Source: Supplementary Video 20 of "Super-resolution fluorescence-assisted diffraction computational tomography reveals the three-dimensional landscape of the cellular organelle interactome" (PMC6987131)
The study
The authors combine label-free 3D optical diffraction tomography (ODT), which maps refractive index, with fluorescence Hessian structured illumination microscopy, and use it to follow organelles in live cells over long periods.

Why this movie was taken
It belongs to a set following single dark vacuoles (the authors' "dark-vacuole bodies") in live COS-7 cells. It is ODT only, with no fluorescent label. Grey level is refractive index difference (Δn, bar from -0.013 to 0.027): bright is optically dense, black is lower than the cytosol. In the paper's ODT images, the brightest vesicles are lipid droplets, larger and less bright vesicles are late endosomes/lysosomes, worm-like segments are mitochondria, and black round vesicles are dark vacuoles. Single panel; the view is magnified during the movie (scale bar 2 µm at first, 1 µm at the end). A red line appears in the later view; it is probably the track of one followed vacuole, but no label says so. The clock, read as min:s, runs from 00:00 to 25:40; volumes are about 5 s apart according to the supplement's timing.

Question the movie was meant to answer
What happens to an individual dark vacuole over time?

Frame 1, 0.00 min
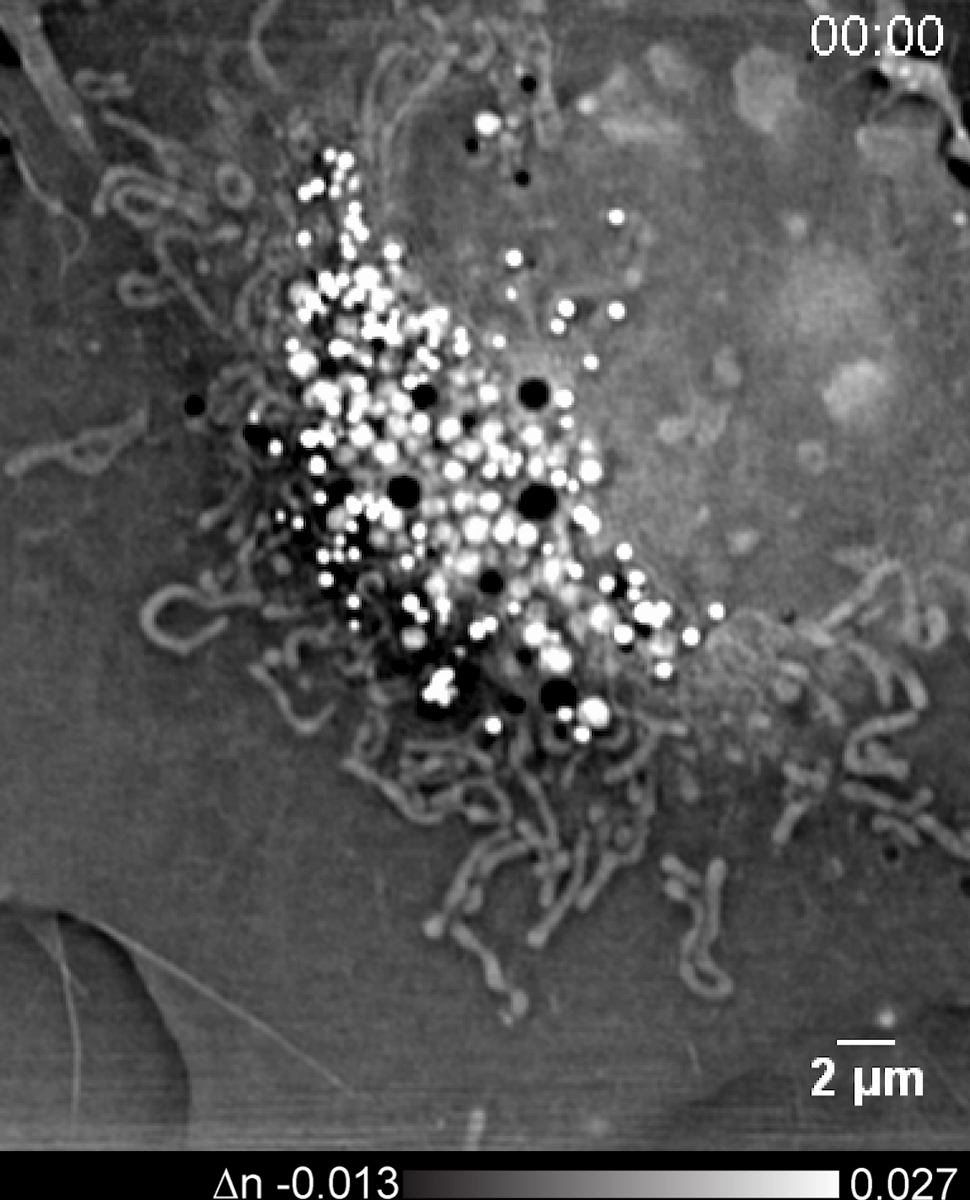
This COS-7 cell keeps its storage, degradative and fluid-filled compartments crowded together beside what is probably the nucleus, the broad smooth region with denser patches that may be nucleoli. Lipid droplets, packed with neutral lipid, are its densest bodies. Somewhat less dense vesicles among them are probably late endosomes and lysosomes, and worm-like mitochondria, some curled into loops, radiate into the thin peripheral cytoplasm. In mammalian cells generally, motors carry such organelles along microtubules, while fusion and fission exchange their membrane and contents.

The dark vacuoles are the puzzle. Their refractive index lies below that of the cytosol, so their lumen must be dilute and watery, unlike the protein-rich lysosome or the oily droplet. A membrane presumably holds that fluid in, and ion and water transport could set its volume. Following single vacuoles will test whether they travel, swell, fuse, shrink or collapse.

At the start the cell looks spread and intact, with elongated mitochondria. Several round vacuoles, from roughly half a micrometre to over one micrometre across, sit among the droplets, and a small one lies alone just outside the cluster, toward the periphery. The diffuse darkness along the cluster's edge may partly be a reconstruction effect beside dense droplets, so only sharply bounded round bodies count securely as vacuoles.

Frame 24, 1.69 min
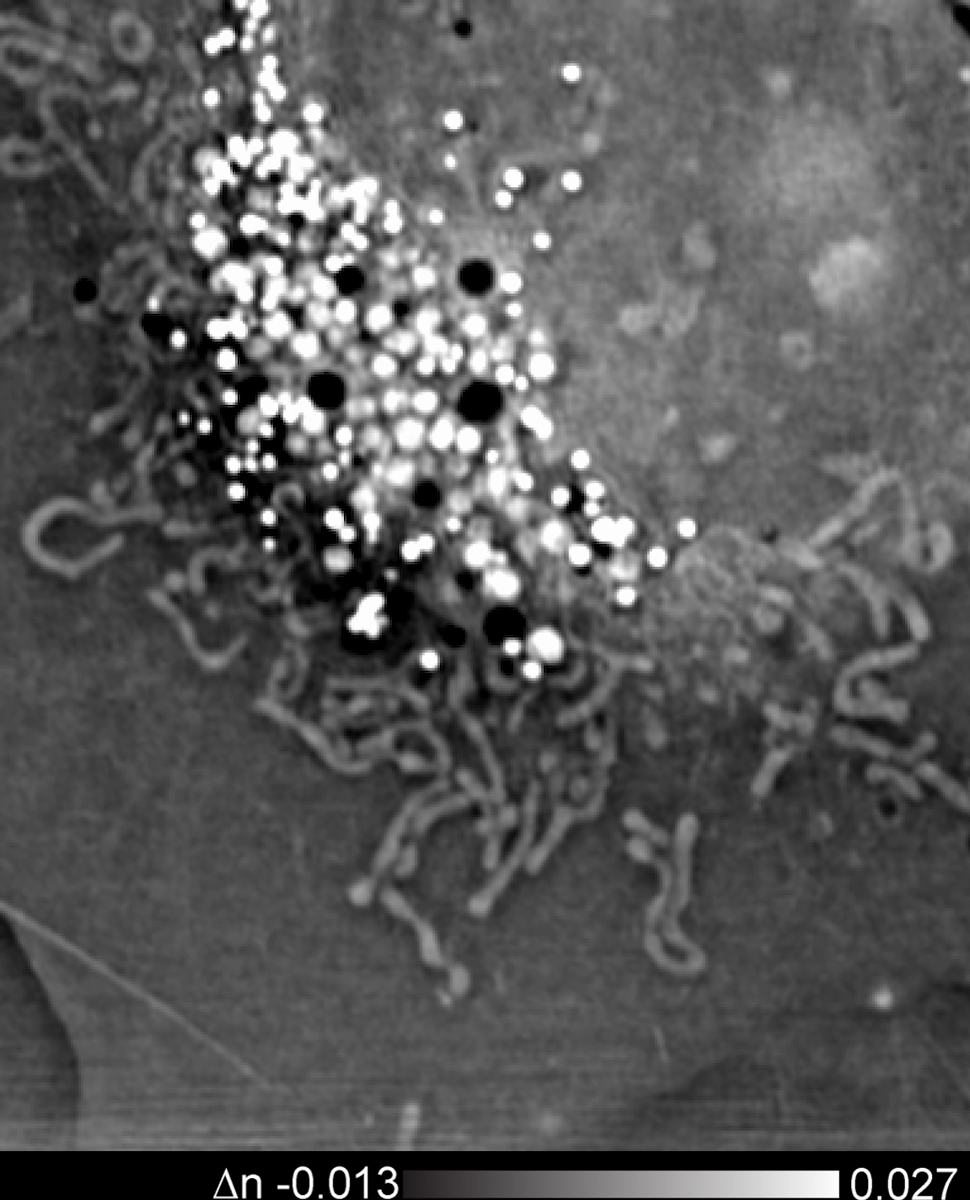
Over the opening sequence the dark vacuoles behave as stable, mobile compartments. The lone vacuole outside the cluster travels roughly 4 µm toward the periphery by the 02:00 stamp, then nearly stops against a looped mitochondrion. A larger one at the cluster's peripheral edge slips out past a big droplet by about 2.6 µm, slowing after 01:20. Run-then-pause movement suggests motor transport along microtubules followed by tethering or crowding, though neither is visible here. Both keep roughly their size, so their membranes probably hold water in near balance. The stamps here advance 10 s per volume, whereas the supplement gives about 5 s, so these moves may have taken half the stamped time.

A small vacuole isolated beyond the short mitochondria behaves differently: it moves almost 3 µm outward by 00:40 and is only a faint smudge at 00:50, so it left the optical section or shrank. A dark body among the droplets beside the nucleus becomes larger and rounder by 02:00, through either swelling or movement into this plane.

One mitochondrion stretches outward by 00:40, and its tip appears as separate pieces by 01:20, consistent with fission or with a link leaving the plane.

The current view shows the starting arrangement again, magnified and without a clock, so it is a replay and not a reversal by the cell.

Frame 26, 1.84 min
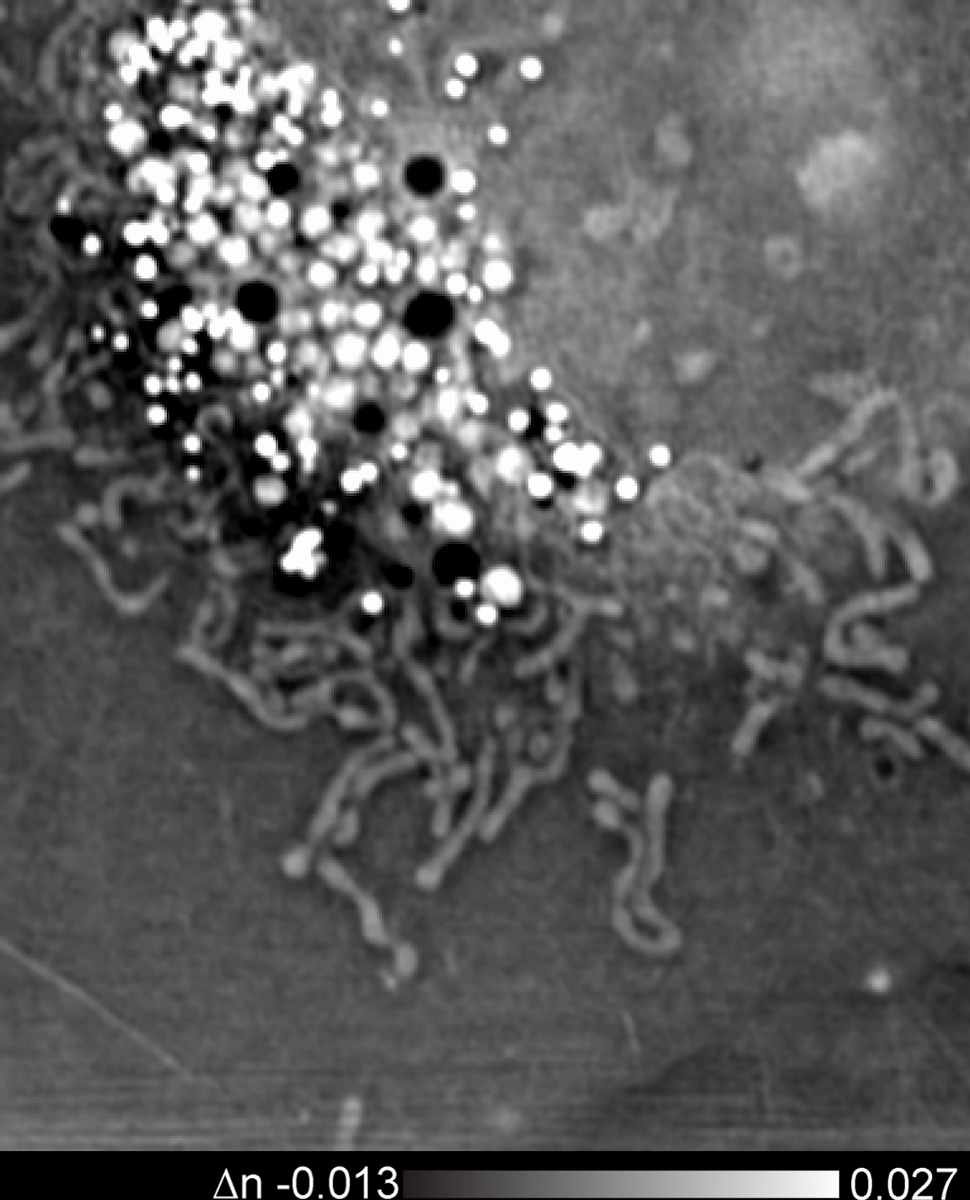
The cell has not moved on in this interval. Every droplet, vacuole and mitochondrion keeps the same position relative to its neighbours while the replayed starting view is enlarged, so the apparent drift of the cluster is not transport, and the vacuoles' larger outlines are not swelling.

The enlargement does show how varied the dark vacuoles are in place and size. The largest are round and sharply bounded, wedged among lipid droplets, which fits fluid held under a tensed membrane. A much smaller one lies well away from the cluster, in the thin cytoplasm just peripheral to a group of short mitochondria. It has a thin, slightly denser rim, which could be its membrane with adjacent cytoplasm, though diffraction at its edge could give the same look. The view is closing in on this sparser region, so this small vacuole may be the one followed next. With few droplets nearby, its movement or volume changes should be easier to read there.

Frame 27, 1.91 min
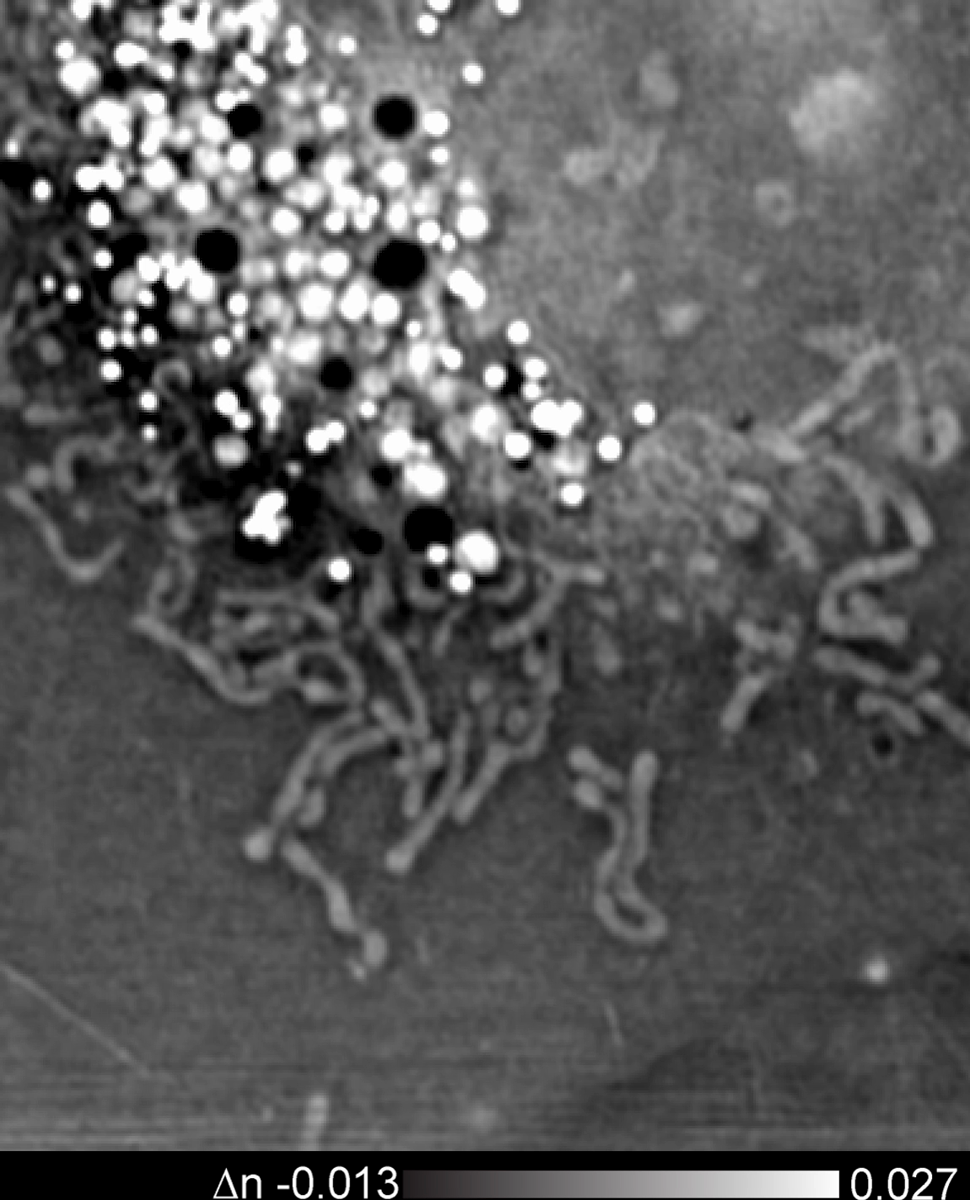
The cell still has not advanced in time: droplets, dark vacuoles and mitochondria keep the same neighbours and shapes as the frozen starting view is enlarged further by about 5%. The cluster's apparent shift and the vacuoles' slightly larger outlines therefore say nothing about transport, swelling or fusion. Dark vacuoles that touch droplets here are simply packed against them, and contact in a single time point cannot show whether the two exchange membrane or contents.

The enlargement closes in on the thin cytoplasm around the small, isolated vacuole. Because the vacuole sits just beyond the short mitochondria, on the side away from the nucleus, it starts with open cytoplasm on its peripheral side. If it is the vacuole followed next, travel outward, return toward the nucleus or a change in volume should be distinguishable.

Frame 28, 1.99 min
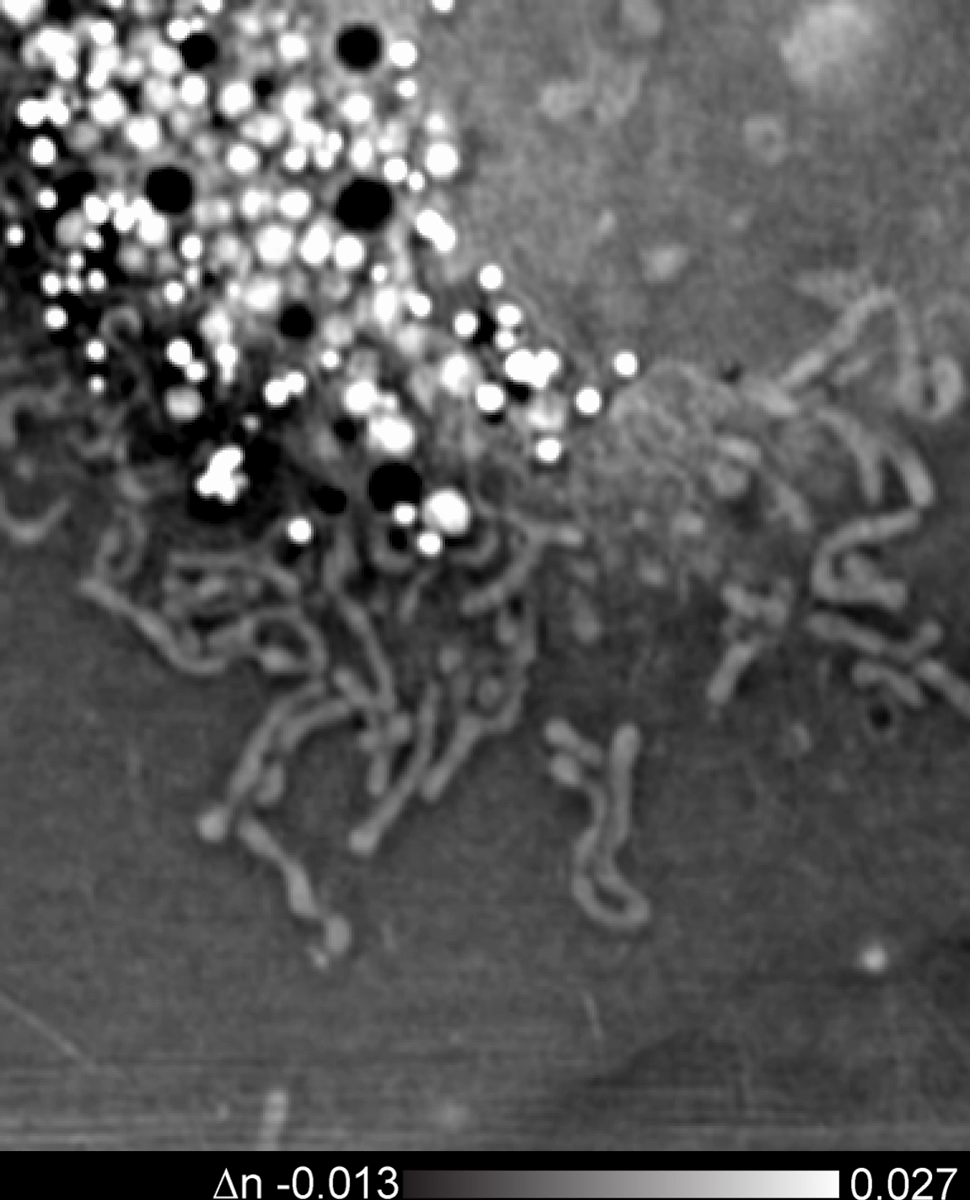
The cell shows no new behaviour here. Droplets, dark vacuoles and mitochondria keep the same shapes and neighbours while the frozen starting view enlarges by roughly another 6%, so nothing has been transported, swollen or fused.

The small isolated vacuole still sits just peripheral to the short mitochondria, and its lumen looks less black than that of the large vacuoles among the droplets. That need not mean it holds more protein or solute: in a vesicle this small, blur mixes the lumen's signal with that of the surrounding cytoplasm, so its contents could be just as dilute. If this vacuole is followed next, a darkening core could therefore mean growth or better centring in the optical plane as readily as dilution. A widening outline, together with a core that stays dark over several time points, would be stronger evidence of water entry or membrane fusion.

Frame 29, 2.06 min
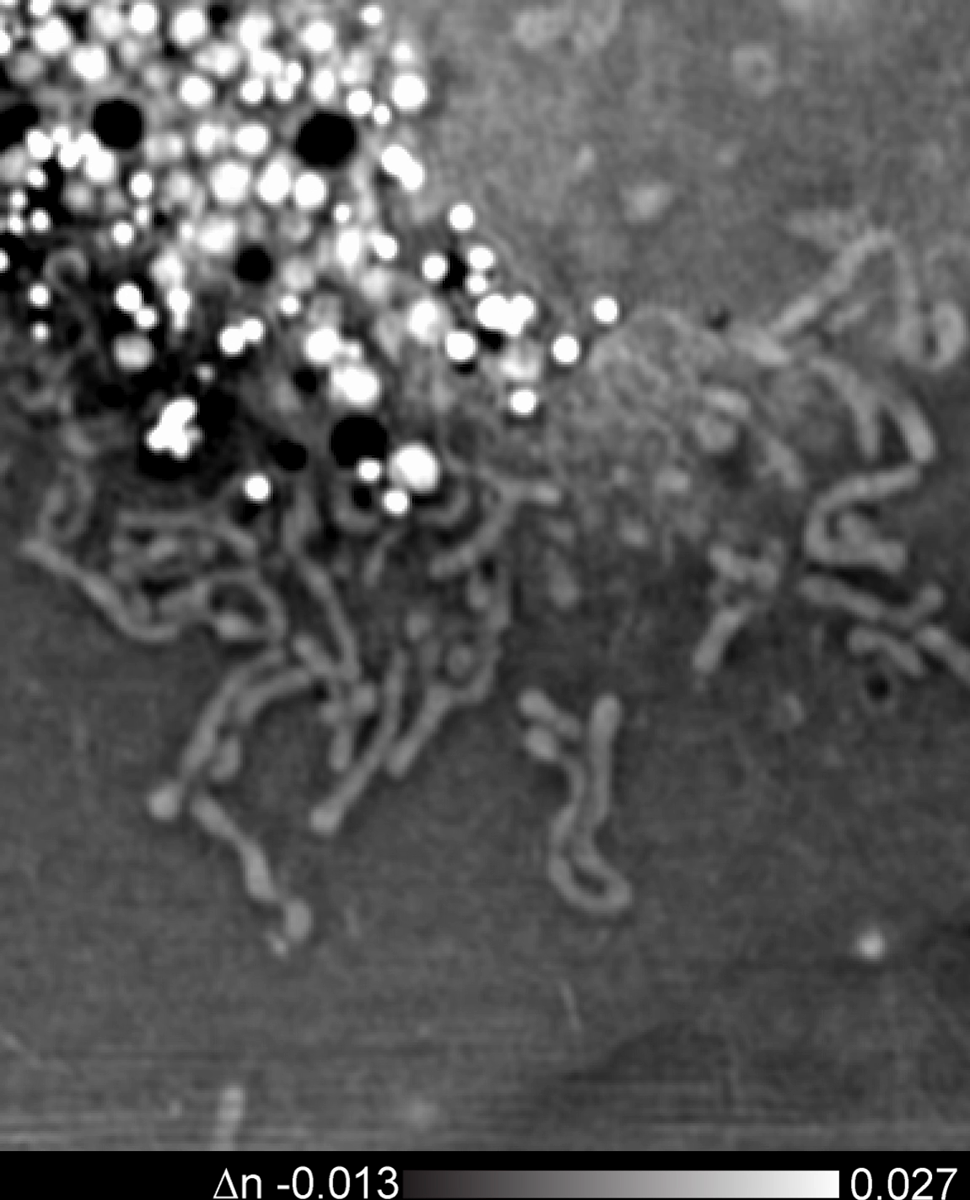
The cell still shows its starting state. Droplets, dark vacuoles and mitochondria keep the same shapes and neighbours under roughly another 6% enlargement, so the vacuoles have neither moved nor changed volume.

The held view does show that the vacuoles differ in shape. The large ones among the droplets are nearly round, as expected when internal fluid keeps the membrane taut. A smaller one at the cluster's peripheral edge, near the largest droplet, is distinctly oval. Its membrane may be slacker, crowding neighbours may be deforming it, or it may be two touching vacuoles that this optical section cannot separate. Rounding at constant volume would suggest relaxation or the end of a fusion, whereas splitting in two would favour separate compartments. The small isolated vacuole beyond the short mitochondria looks round and has no droplet pressing on it, so its later shape should be less affected by crowding.

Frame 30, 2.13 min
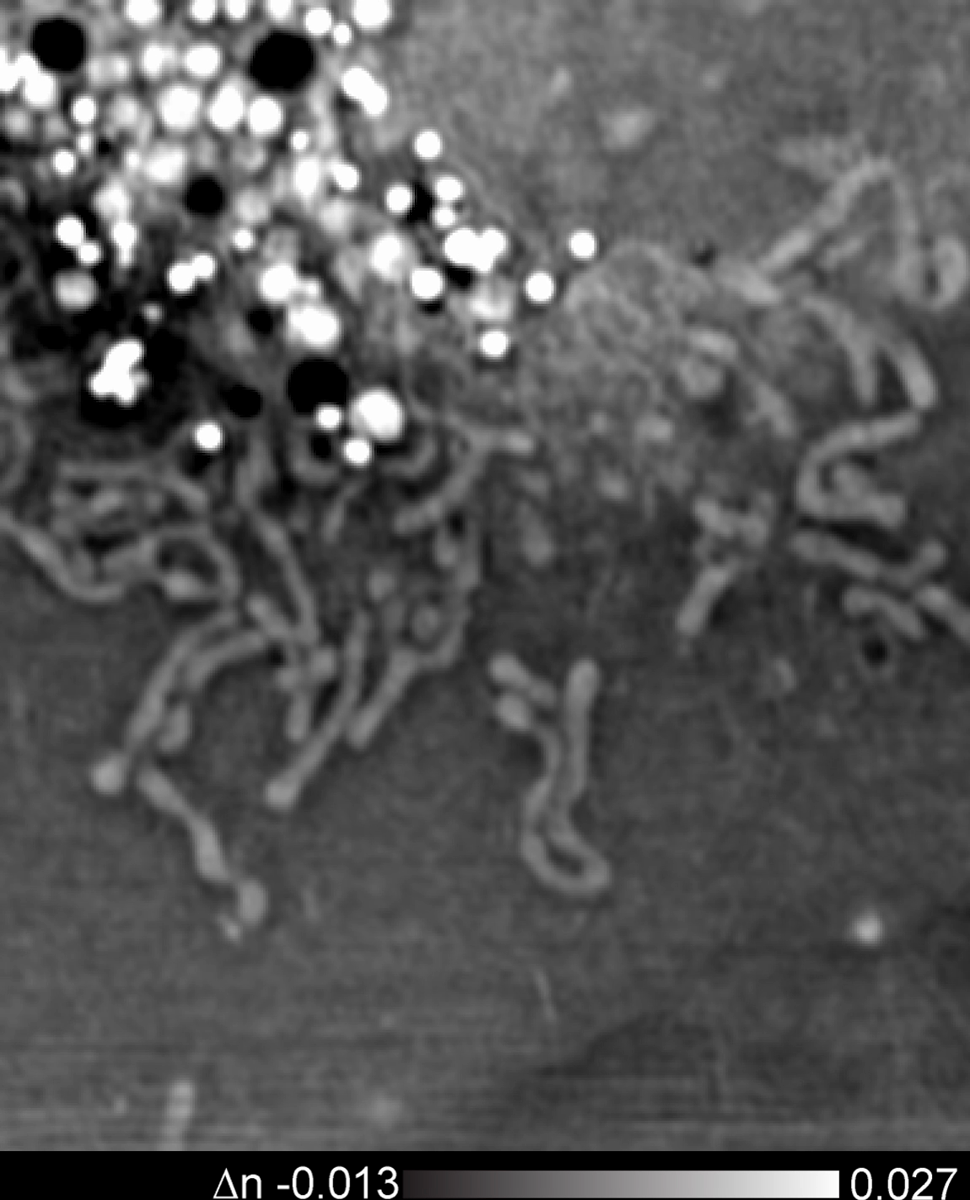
The cell is still held at its starting moment. Droplets, dark vacuoles and mitochondria keep the same relative positions and shapes under roughly another 8% enlargement, so no transport, swelling or fusion has occurred.

One arrangement is now easier to see. At the cluster's peripheral edge, just outside the large round vacuole, a small dark body sits between two lipid droplets, and a curved, moderately dense strand, probably a mitochondrion, cups its outer side. In other cells, mitochondria form close contacts with endosomes and droplets that can pass lipids or ions. Here the optical section shows only that they are neighbours, and the dark body could partly be a diffraction trough between dense droplets. If it is a true vacuole, it should keep its rounded dark core when those droplets move away. The isolated vacuole beyond the short mitochondria has no such bright neighbours, so it is the cleaner test of vacuole behaviour.

